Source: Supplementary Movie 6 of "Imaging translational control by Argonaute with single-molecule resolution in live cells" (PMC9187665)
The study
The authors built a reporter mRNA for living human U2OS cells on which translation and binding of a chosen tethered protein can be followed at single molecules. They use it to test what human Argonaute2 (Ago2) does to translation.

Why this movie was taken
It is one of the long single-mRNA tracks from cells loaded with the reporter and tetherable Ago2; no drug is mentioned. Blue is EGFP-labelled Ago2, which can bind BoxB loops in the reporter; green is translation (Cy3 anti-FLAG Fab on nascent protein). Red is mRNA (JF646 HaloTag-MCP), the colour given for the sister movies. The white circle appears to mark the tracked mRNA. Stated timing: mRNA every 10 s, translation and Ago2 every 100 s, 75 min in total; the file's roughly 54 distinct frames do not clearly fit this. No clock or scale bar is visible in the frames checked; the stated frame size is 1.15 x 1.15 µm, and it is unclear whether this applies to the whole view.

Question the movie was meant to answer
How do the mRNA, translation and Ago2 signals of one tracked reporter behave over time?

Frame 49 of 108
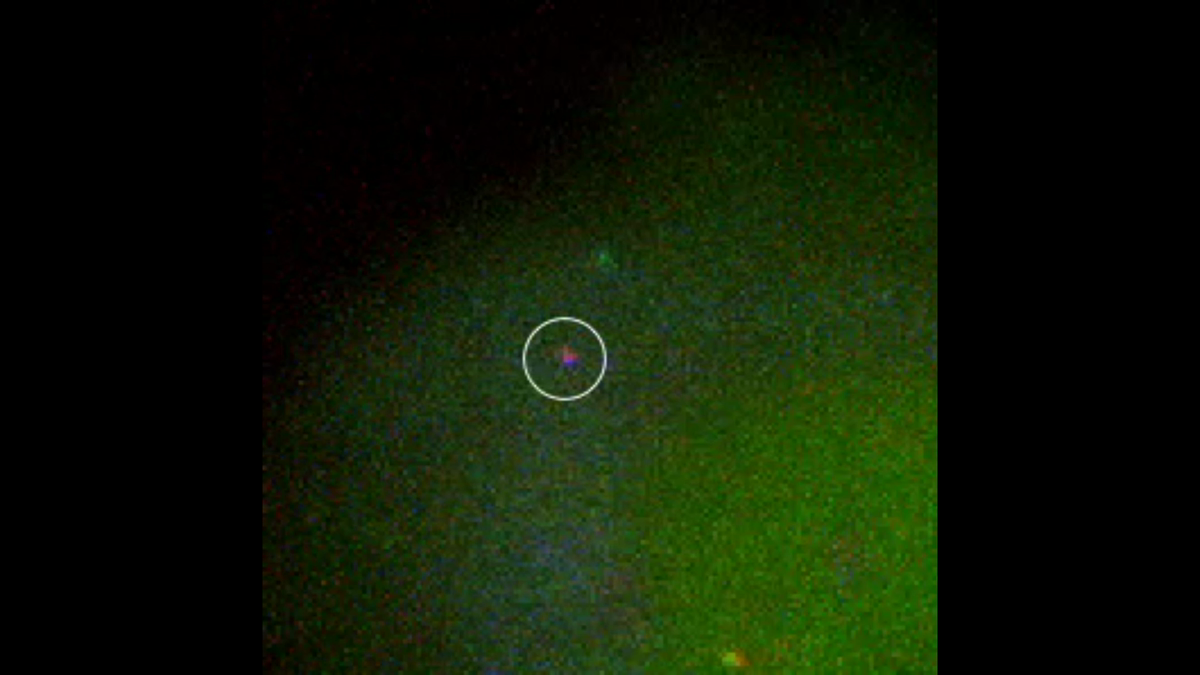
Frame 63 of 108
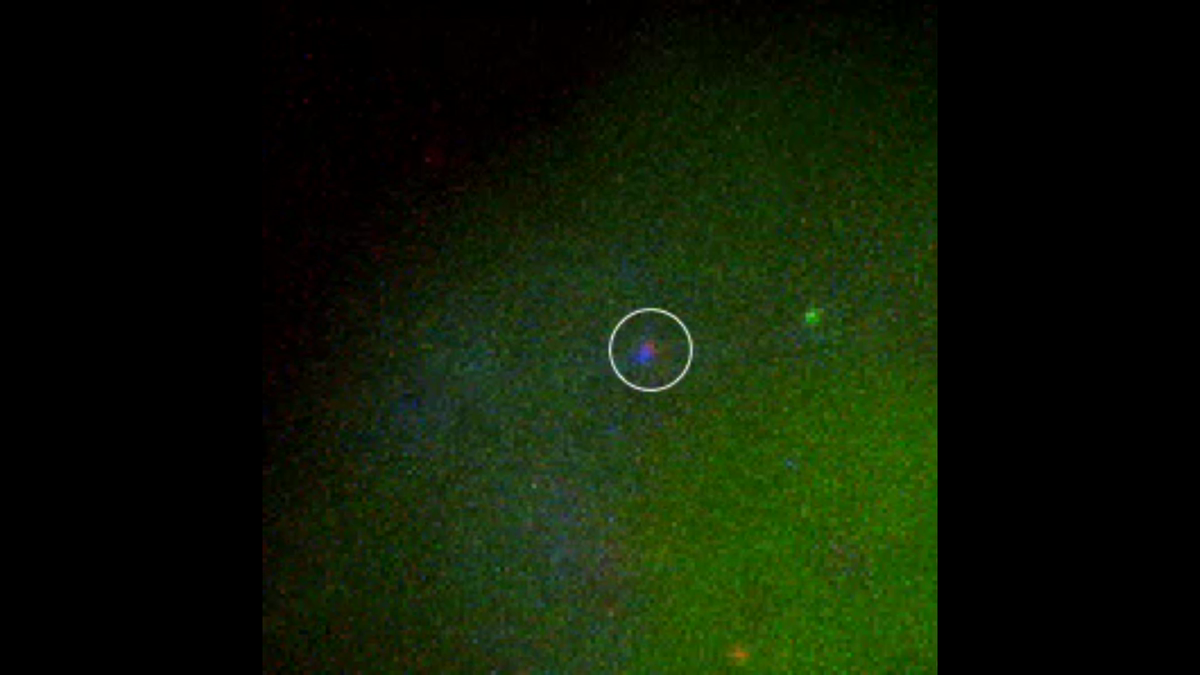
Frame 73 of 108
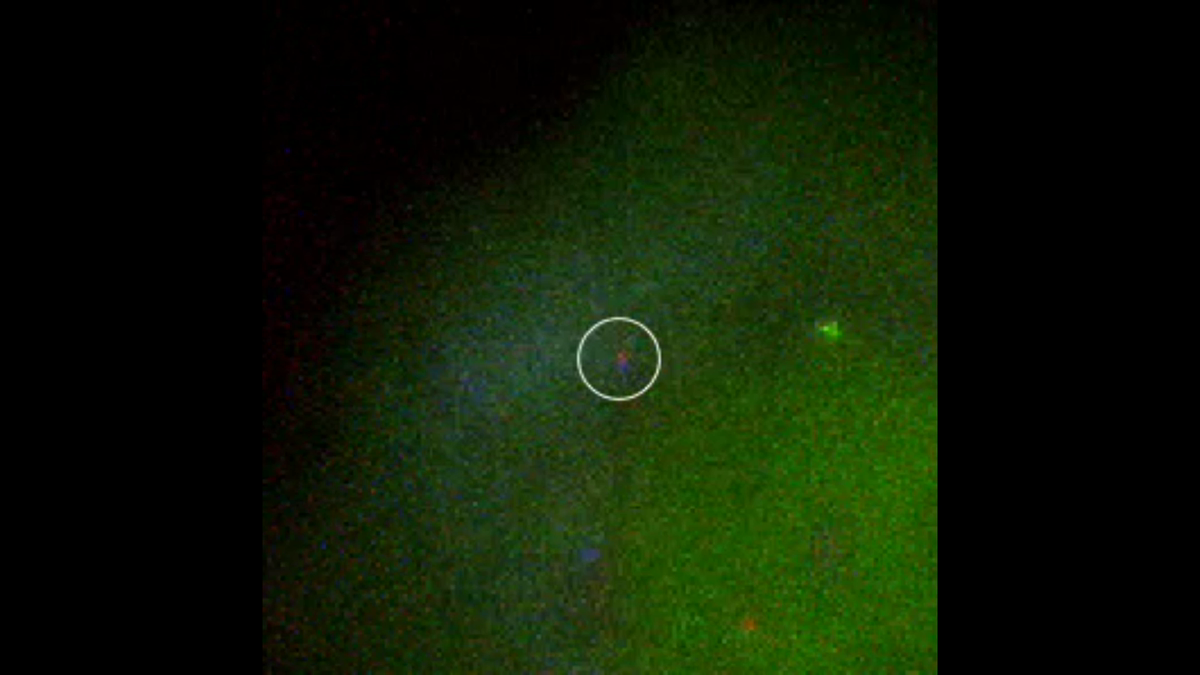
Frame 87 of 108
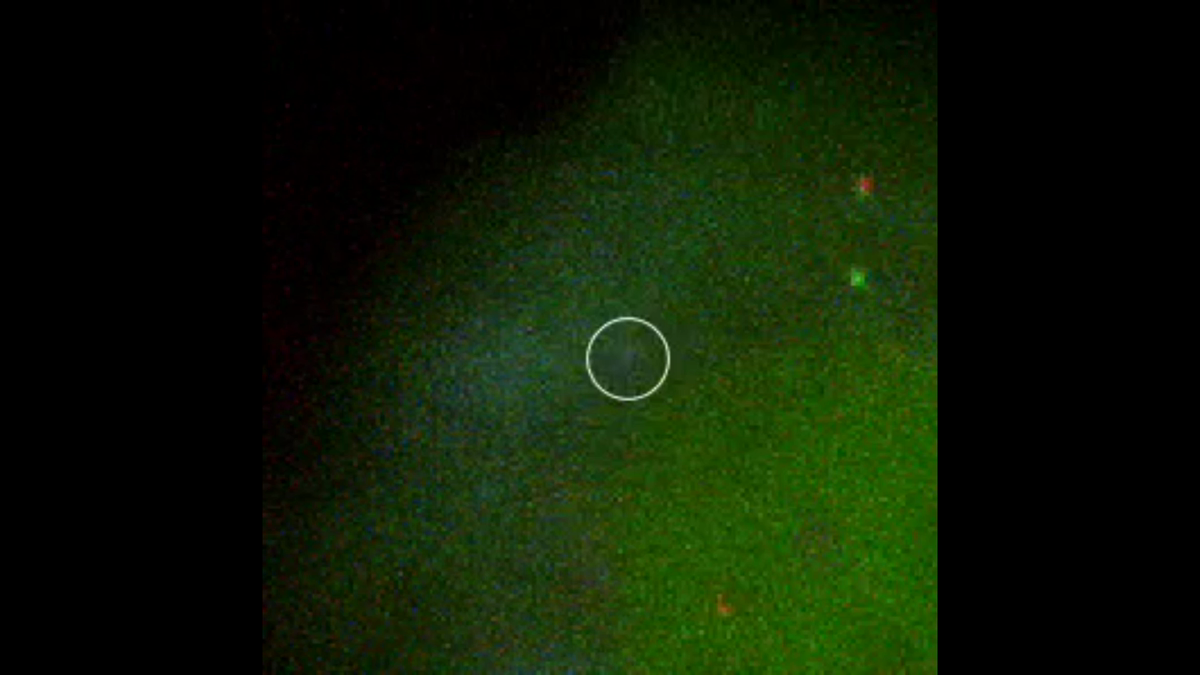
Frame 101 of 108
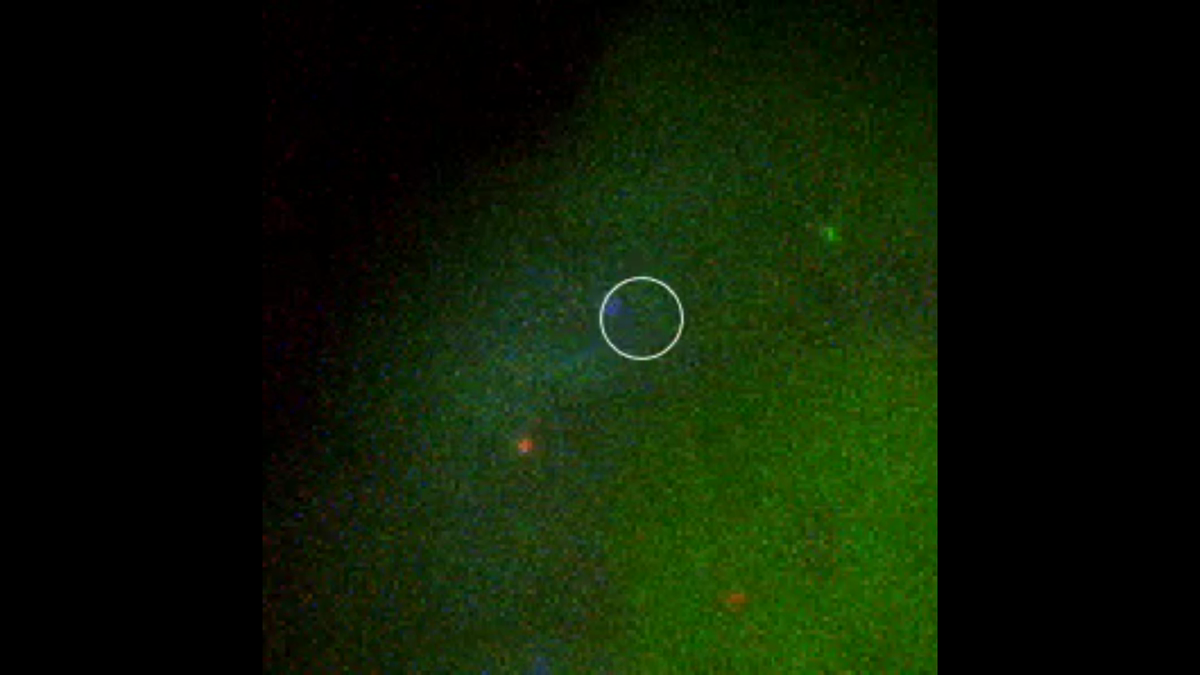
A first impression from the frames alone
The MCP-free Fab focus persists and brightens instead of running off. Frames: the focus is weak at frame 49, looks brighter and more compact around frames 67-87, dims somewhat near the end, and is still present at frame 107. Established: at the elongation rates cited in the notes, loaded ribosomes should clear within minutes, and a transcript cut before its stop codon would stall ribosomes unless rescue pathways clear them. Inference: it may be a 5' fragment that keeps initiating or collects stalled ribosomes, a reporter without MCP, or a protein aggregate. Brightening is the most informative feature, because pure run-off predicts only decline.

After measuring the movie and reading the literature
Split-off protein-synthesis spot outlives expected run-off
In one movie, as a reporter mRNA lost its protein-synthesis signal, an equally bright spot without detectable mRNA label appeared about 4 µm away and lasted about 50 minutes, longer than ribosomes should need to finish this message, but what the spot contains was not tested.

This is one event in one movie, and the tests that would settle it (puromycin after a split, coding-region FISH) cannot be run here.

A translating reporter glows green because antibody fragments coat the chains growing on it. When initiation stops, chains finish and the glow fades. The authors measured this: after harringtonine half is gone in about 10 min, most in about 20, and strong spots in their movie fall from about 40 to 5-8.

Here, between frames 45 and 47, about 38 min in, the tracked mRNA loses green but keeps mRNA and Ago2 signal, both dimmer. In the same 100 s interval a green focus appears about 4 µm away; no green-only focus passed 7 SD in the 23 images before. Its early brightness, 10.2k, resembles the mRNA's 11.5k. It shows no red or blue beyond display crosstalk and is present in 31 of 31 images, about 50 min.

Brightness goes 10.2k, 16.6k, 13.3k, 10.6k. The Fab-rich area is flat and the focus does not narrow, so lamp drift and refocusing are poor explanations, and 'more compact' is not supported. But the rise coincides with slowing and denser surroundings, brightness follows local background, the mRNA itself ranged 7.7k-17.9k before, and simulated fluctuations match the rise in 1-9% of runs. The brightening is in the pixels; it is weak evidence for new ribosomes.

Persistence is firmer. The paper's run-off equation predicts 0.1% left at 50 min at 1.4 aa/s and 1% at 1 aa/s; after 40 min the focus has 110% of its starting value. If it is a translation site, simple run-off does not fit. Held ribosomes have precedent: 33 of 43 stalled mRNAs were tracked over 40 min in U2OS. Continued initiation on a piece lacking BoxB and MS2 would also fit, and a 3' UTR cut would spare the stop codon. Both are inference.

Counts against: 1 of 2 sister track movies (Movie 5) holds an MCP-free focus with no split from its mRNA, and about 10 of 21-25 bright detections survive puromycin in Movie 2, some on Fab lines. So an aggregate (0.22) or coincidental arrival (0.22) stays open, and I give ribosome-bearing fragment 0.5.

The paper reports splitting (2 of 26), suggests cleavage, and draws the free focus at 51 min, but plots only signal at the mRNA. The focus's later life and its clash with run-off were not found there. This is a lead on fragment fate, not a mechanism.

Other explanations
1. Released tagged-protein cluster or aggregate, 0.22. For: 50 min life, no MCP, Movie 5 focus, puromycin-resistant Fab detections in Movie 2. Against: polysome-like brightness and appearance at the moment of loss. Not excluded.
2. Unrelated Fab focus or unlabelled reporter arriving as the mRNA went silent, 0.22. For: Movie 5 shows such an arrival; first distance about 4 µm, and the early focus moves up to 2.6 µm per image. Against: none above 7 SD in 23 preceding images; similar brightness. Not excluded.
3. MCP loss or bleaching on an intact reporter, 0.03. Against: red and blue persist at the original track.
4. Other, 0.03.
For the brightening alone: refocusing, about 0.1 (no narrowing); slower motion or denser surroundings, about 0.35 (coincide with the rise; background correlation rho 0.49 after frame 63). Motion is weakened by rho 0.6 (p = 0.21, opposite sign) within frames 49-59 and -0.23 (p = 0.29) after 63; chance fluctuation, about 0.3.
Late decline: Fab-rich area changes only about 2%, though a bound pool could bleach differently.

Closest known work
Nearest outside paper, opened: PMC4889334, SunTag imaging in U2OS. About 5-10% of mRNAs keep translation signal 15 min after harringtonine; 33 of 43 stalled mRNAs were tracked over 40 min, and puromycin removed the signal. Same: nascent-chain foci lasting far beyond run-off. Differs: labelled mRNA, drug-treated, no split.
PMC9187665 (source, opened): same event; reports the split, not the later fate of the focus.
Abstracts only: PMC6949252, no-go cleavage of truncated mRNA in yeast, biochemical; PMC4954961, Ago-catalysed cleavage in human cells with oligouridylated 5' fragments. Source references 26 and 47 on imaged cleavage were not found or opened, and may hold closer cases.
Left as new: in 1 event, an MCP-free focus keeping translation-site brightness for about 50 min after a split.

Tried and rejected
Global illumination change (Fab-rich area flat). Sharper focus (no narrowing). First detection was dominated by the drawn circle; circle masked in a check. The fit at frame 105 first missed the focus; position corrected from the image. Late tracked-mRNA green at frames 97 and 99 (25.9 and 22.5) falls where another red/green spot passes and the circle appears to jump, so it was not read as renewed translation. Last Movie 7 image counts like the first, probably a loop, and was ignored. Green-only and mRNA-bound foci were not separated in Movies 2 and 7. The lower-right red/green spot was not usable as a brightness control, since it drops to the frame edge.

